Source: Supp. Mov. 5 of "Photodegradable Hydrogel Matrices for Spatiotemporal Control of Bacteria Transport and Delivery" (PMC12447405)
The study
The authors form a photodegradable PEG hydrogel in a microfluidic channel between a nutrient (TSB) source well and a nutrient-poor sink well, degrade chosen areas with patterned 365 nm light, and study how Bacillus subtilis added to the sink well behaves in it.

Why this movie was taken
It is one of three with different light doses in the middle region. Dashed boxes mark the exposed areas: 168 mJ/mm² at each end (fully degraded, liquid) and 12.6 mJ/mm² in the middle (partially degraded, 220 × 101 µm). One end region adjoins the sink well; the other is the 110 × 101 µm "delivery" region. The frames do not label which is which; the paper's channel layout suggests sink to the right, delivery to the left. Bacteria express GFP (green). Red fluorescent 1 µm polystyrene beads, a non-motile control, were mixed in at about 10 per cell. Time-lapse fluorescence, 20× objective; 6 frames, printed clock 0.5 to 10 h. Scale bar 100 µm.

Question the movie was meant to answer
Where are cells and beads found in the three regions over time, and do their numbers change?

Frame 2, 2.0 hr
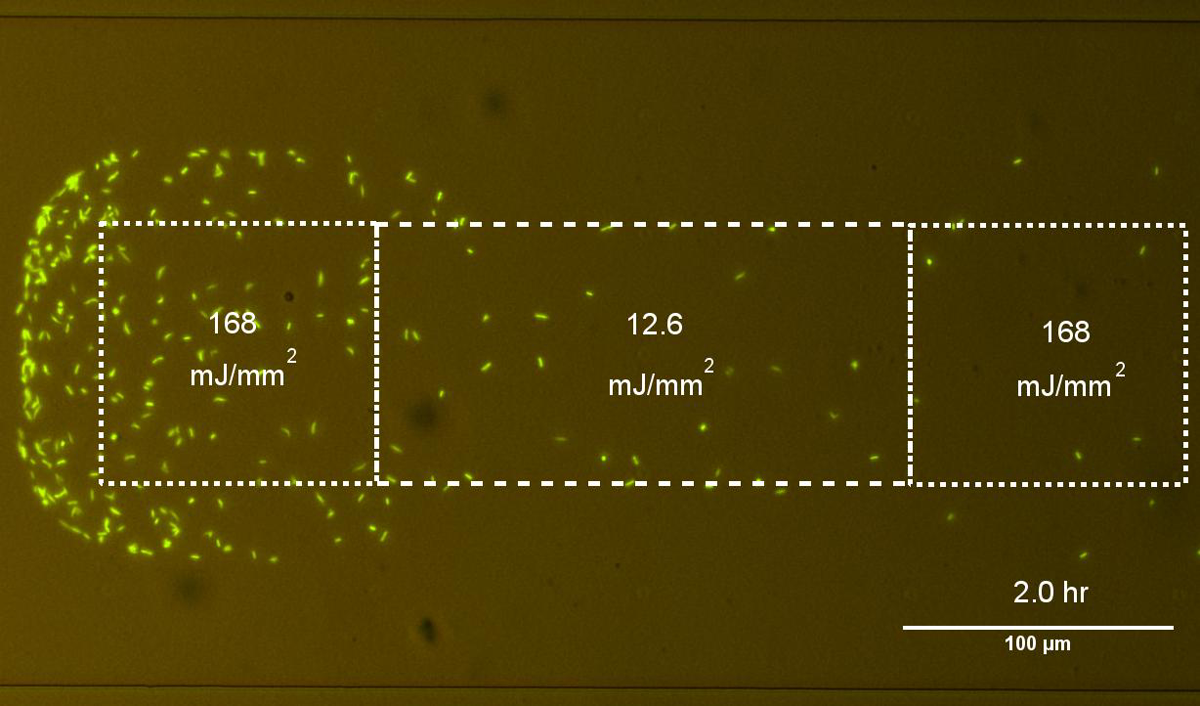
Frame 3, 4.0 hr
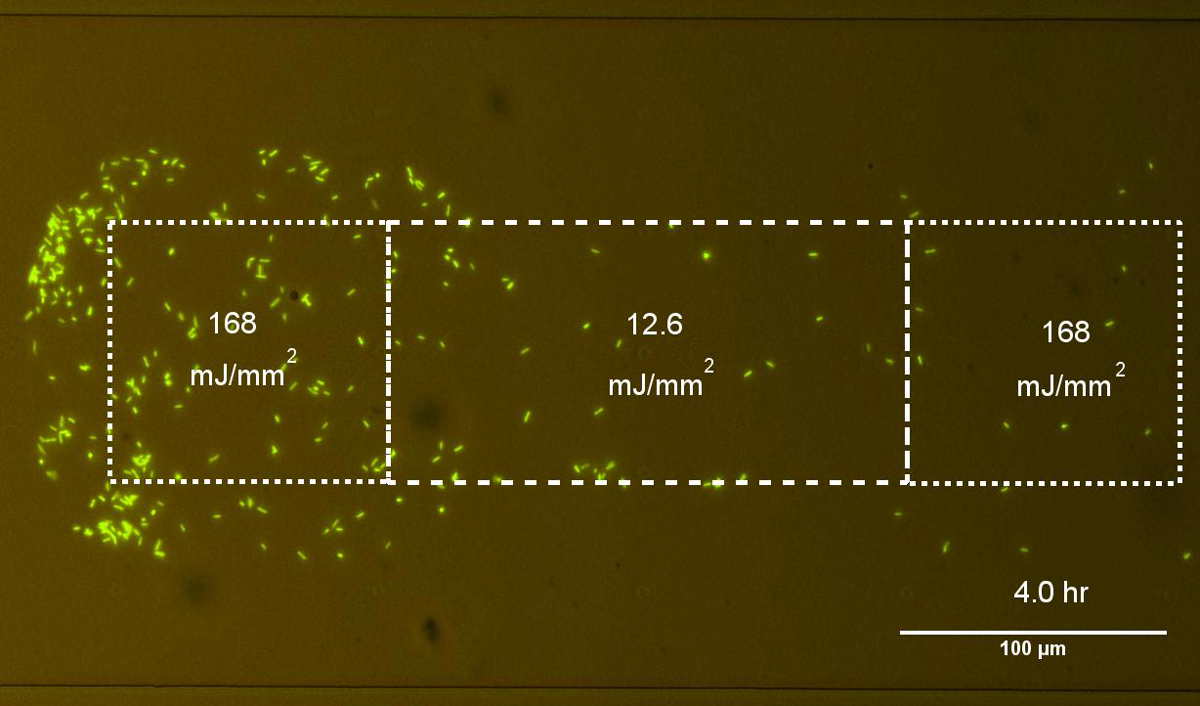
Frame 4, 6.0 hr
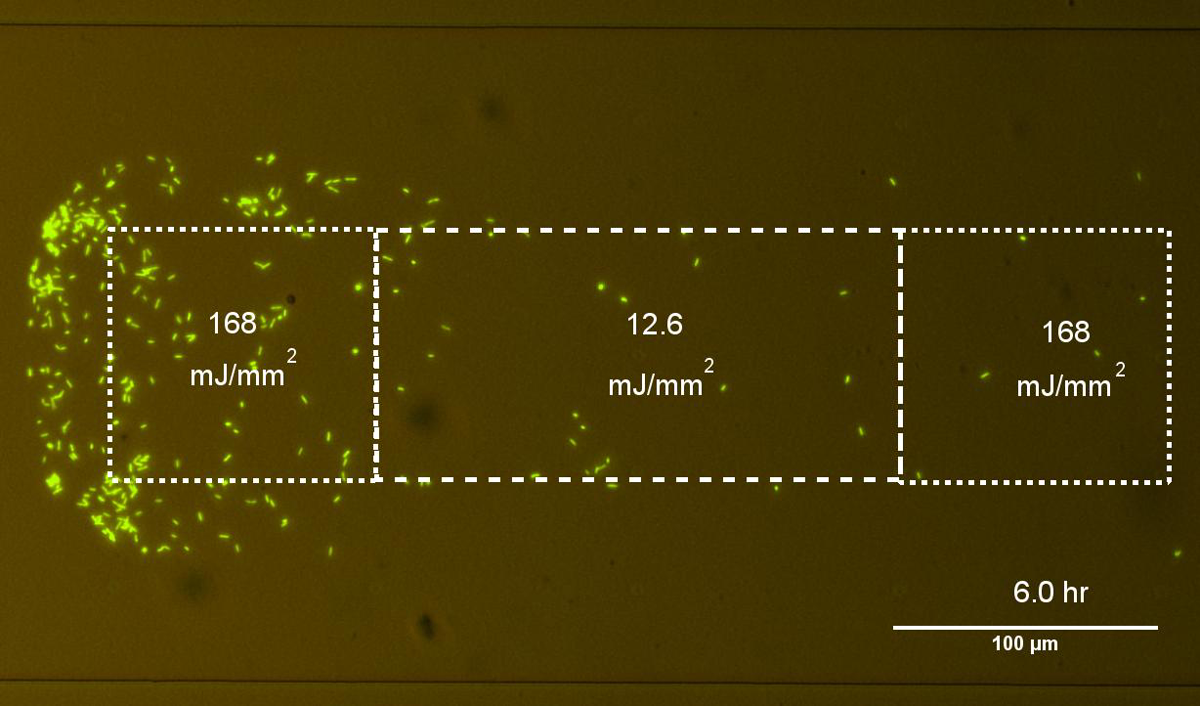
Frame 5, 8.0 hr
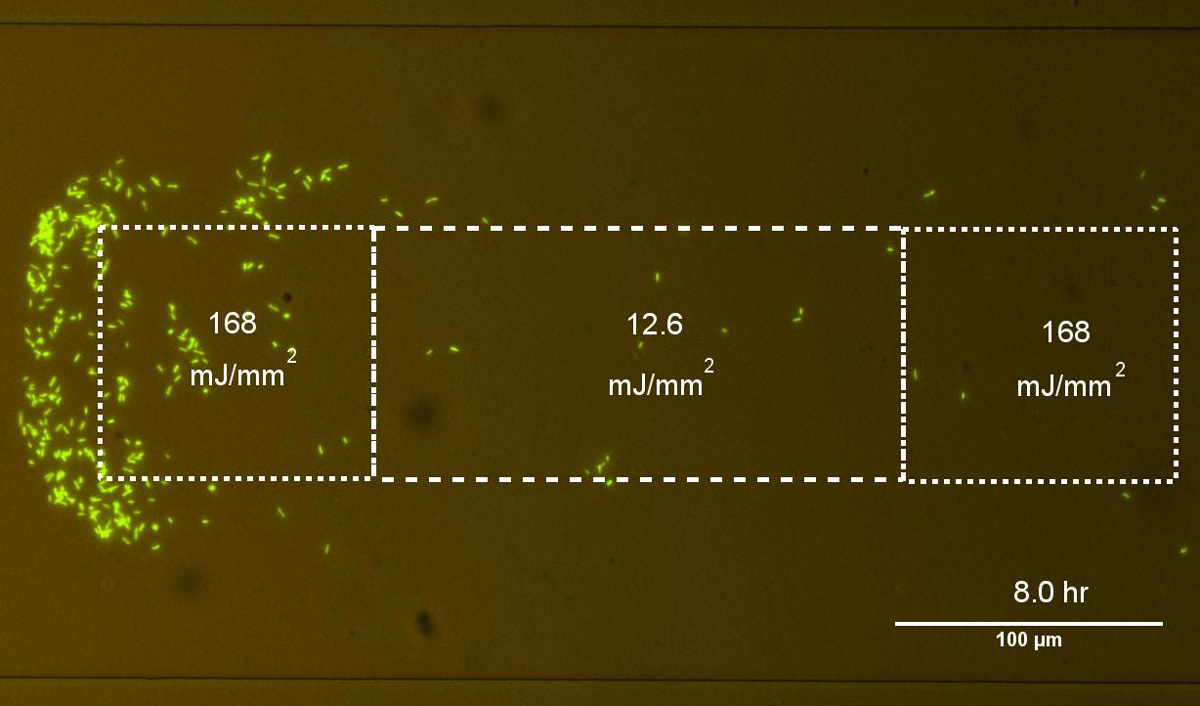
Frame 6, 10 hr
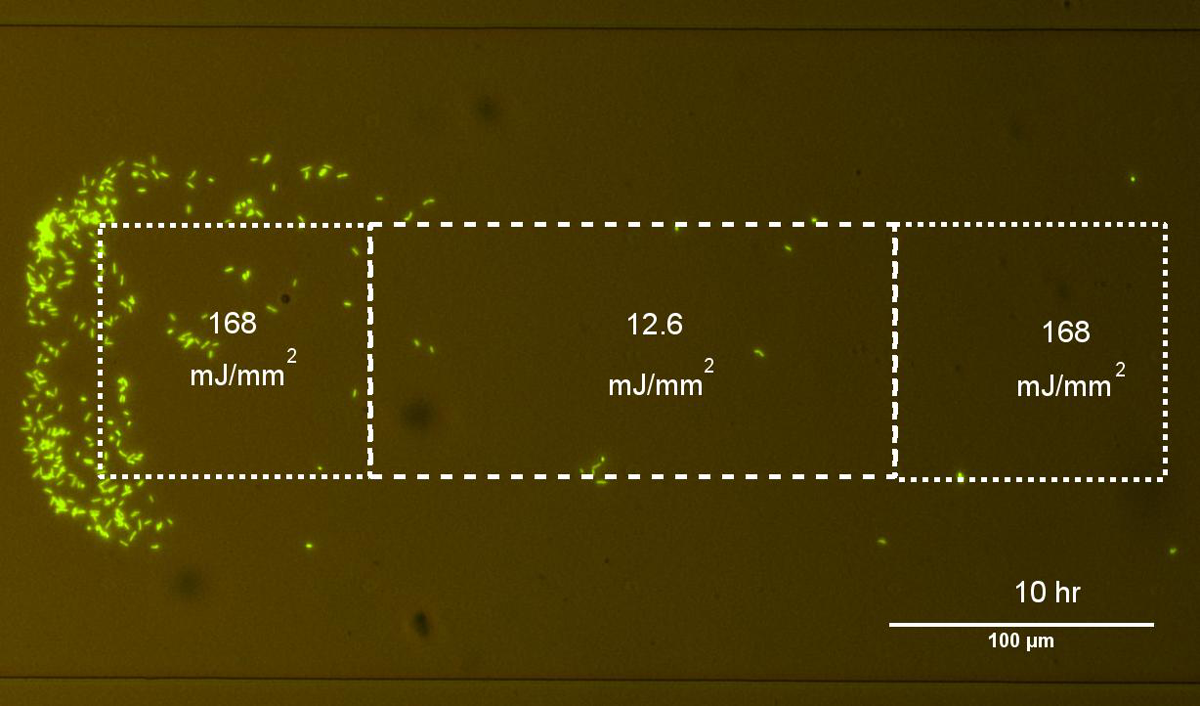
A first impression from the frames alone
Cells in the nominally liquid region hold nearly the same positions for 2 h. Seen: relative to the box, the loose interior cluster and the small group above it occupy nearly the same places at 8 and 10 h, with similar outlines. At 0.5-4 h the interior cells were rearranged between frames. Established: in free liquid, even a non-motile micrometre-sized cell would diffuse tens of micrometres or more in 2 h, and a swimmer much further. Inference: these cells are probably attached to the floor, to residual gel or to each other, so late-phase retention may be a switch to a sessile state (matrix, loss of flagella) rather than continued chemotaxis. Incomplete liquefaction is the main alternative.

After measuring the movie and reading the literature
Bacteria gradually settle in the liquid pocket
In a liquid pocket where swimming bacteria gather, an estimated one cell in six (30 matches above chance among 186 cells) is found at an already occupied spot two hours later by 8 to 10 hours, against almost none in the first hours; most cells in the two clumps the reader pointed to had still shifted.

Two limits come first. The cause cannot be tested: six frames, two hours apart, hold no fast tracking, depth or reporter. And several counts go against the first reader. Of the cells inside the box, 4 of 26 match between 8 and 10 h (0.8 expected), no better than 4 of 28 the interval before. The small upper group has 0 of 3 matches, the loose cluster 3 of 9. The cluster's centre shifts about 5 µm and the small group's about 3 µm, and most rods have moved or turned. The clumps keep their site; their cells mostly do not keep their positions.

What holds is a trend over the whole pocket of swimming-accumulated Bacillus subtilis. Using a null displaced by only a few micrometres, so that a persisting clump does not count as persisting cells, same-place matches are 16/158, 21/184, 26/183, 42/181 and 51/186 over the five intervals, against 13.0, 13.8, 18.0, 18.4 and 21.2 by chance. Demanding the same rod angle leaves 8, 10, 13, 20 and 26 against 5.0 to 6.8. A small excess exists early; the step comes after 6 h. Total detected cells are flat from 2 h.

The 42 mJ/mm² movie repeats this (69/270 against 27.3 at 8-10 h; with angle 31 against 8.0). The sparse 4.2 movie does not: with angle, 4 matches against 4.7 expected. That is 1 of 2 sister movies, one device each.

The measurement finds known cases: no stationary interior cells in fully degraded liquid over 20 s (1/67, 1.1 expected), but 27/31 at the impermeable edge and 27/42 in partly degraded gel. Liquid made with this dose lets cells swim, in another device. Residual gel may still act at the fringe.

The likeliest reading, inferred, is that a minority stick to glass, PDMS, gel edge or neighbours in an 8.3 µm high channel. The authors already plot immobilised cells in Fig. 5B and suggest floor or ceiling contact, for partly degraded gel and without a time course. Fig. 3B shows clumps in liquid already in a short experiment, Fig. 8B shows these clumps without comment, and Fig. S4C gives the layout. A sessile switch is known in this species, but nothing here favours it over plain sticking.

What is left as new is small: in 2 of 3 movies, late cells in the liquid pocket exchange less than early ones, so late counts may include captured cells.

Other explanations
1. Regulated motile-to-sessile switch. For: known in B. subtilis, hours-scale. Against: nothing here tests it; cells still relocate to the front up to 10 h; plain sticking gives the same frames. About 10% as main cause.

2. Incomplete liquefaction. For: much retention lies at the fringe outside the drawn box (8-10 h 5/20, null 1.1) and near the wall, where soft gel is plausible; gel-held cells are stationary in si_003 (27/42). Against in the interior: cells rearranged through the same area at 0.5-4 h, and the si_002 liquid has none stationary. That control is a different device. About 10% as main cause; likely a contributor at the fringe.

3. Turnover: different cells at a favoured spot. For: both named groups gain, lose and turn cells; the excess falls from 16% to 10% when angle must agree. Against: the angle-matched excess still rises (26/186, null 6.8). Probably real within the clumps; about 10% as main cause.

4. Artefact (repeated frame, drift, crowding). Crowding is met by the clump-scale null, drift by shift freedom, a repeated frame by most cells differing. Under 5% for the trend. The reader's impression of similar outlines does overstate it.

5. Dead or light-damaged cells settling: not testable; no viability stain.

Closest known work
Nearest, opened: PMC12447405 (source). Same: immobilised B. subtilis counted in the same kind of device (Fig. 5B), same suggested cause. Differs: partly degraded gel and edges, no time course. What is left as new is only the rise with time in the liquid region, in 2 of 3 movies.
PMC6123443 (opened, passages): hag and tapA expression switching in single cells in a microfluidic chamber; hag deleted to stop movement, no gradient.
PMC3000366 (opened, passages): EpsE clutch and matrix enzyme; a mechanism for stopping, not this setting.
PMC3963450 (opened, passages): blocked flagellar rotation activates DegS-DegU; a mechanism only.
PMC11500573 (abstract only): flagellin mutation and aggregation in a lab-adapted strain.
PMC7275075 (abstract only): motile bacteria attaching to curved surfaces under flow; other species.
The search covers titles and abstracts of open papers only.

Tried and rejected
Drawn boxes as reference: frames differ in shift (about 20 px), scale (2%) and rotation. Small group as fixed cells: 0/3 and zero-shift correlation 0.15; free shift search gives 0.70 at 8 px here but 0.86 between 6 and 8 h at 12 px, so uninformative. Wide nulls alone: could mistake persistent clumps for persistent cells, so replaced by the 8-12 px null and angle test. My first statement that the rise starts at 4-6 h is narrowed: under the strict test that interval (26/183, null 18.0) is no larger in excess than 2-4 h (21/184, 13.8). My first statement that both sister movies repeat it is withdrawn: 1 of 2. Registration of the 42 movie is poorer (up to 5.8 px in frame 1). Beads seen only late and not in the left pocket, so not a tracer there.

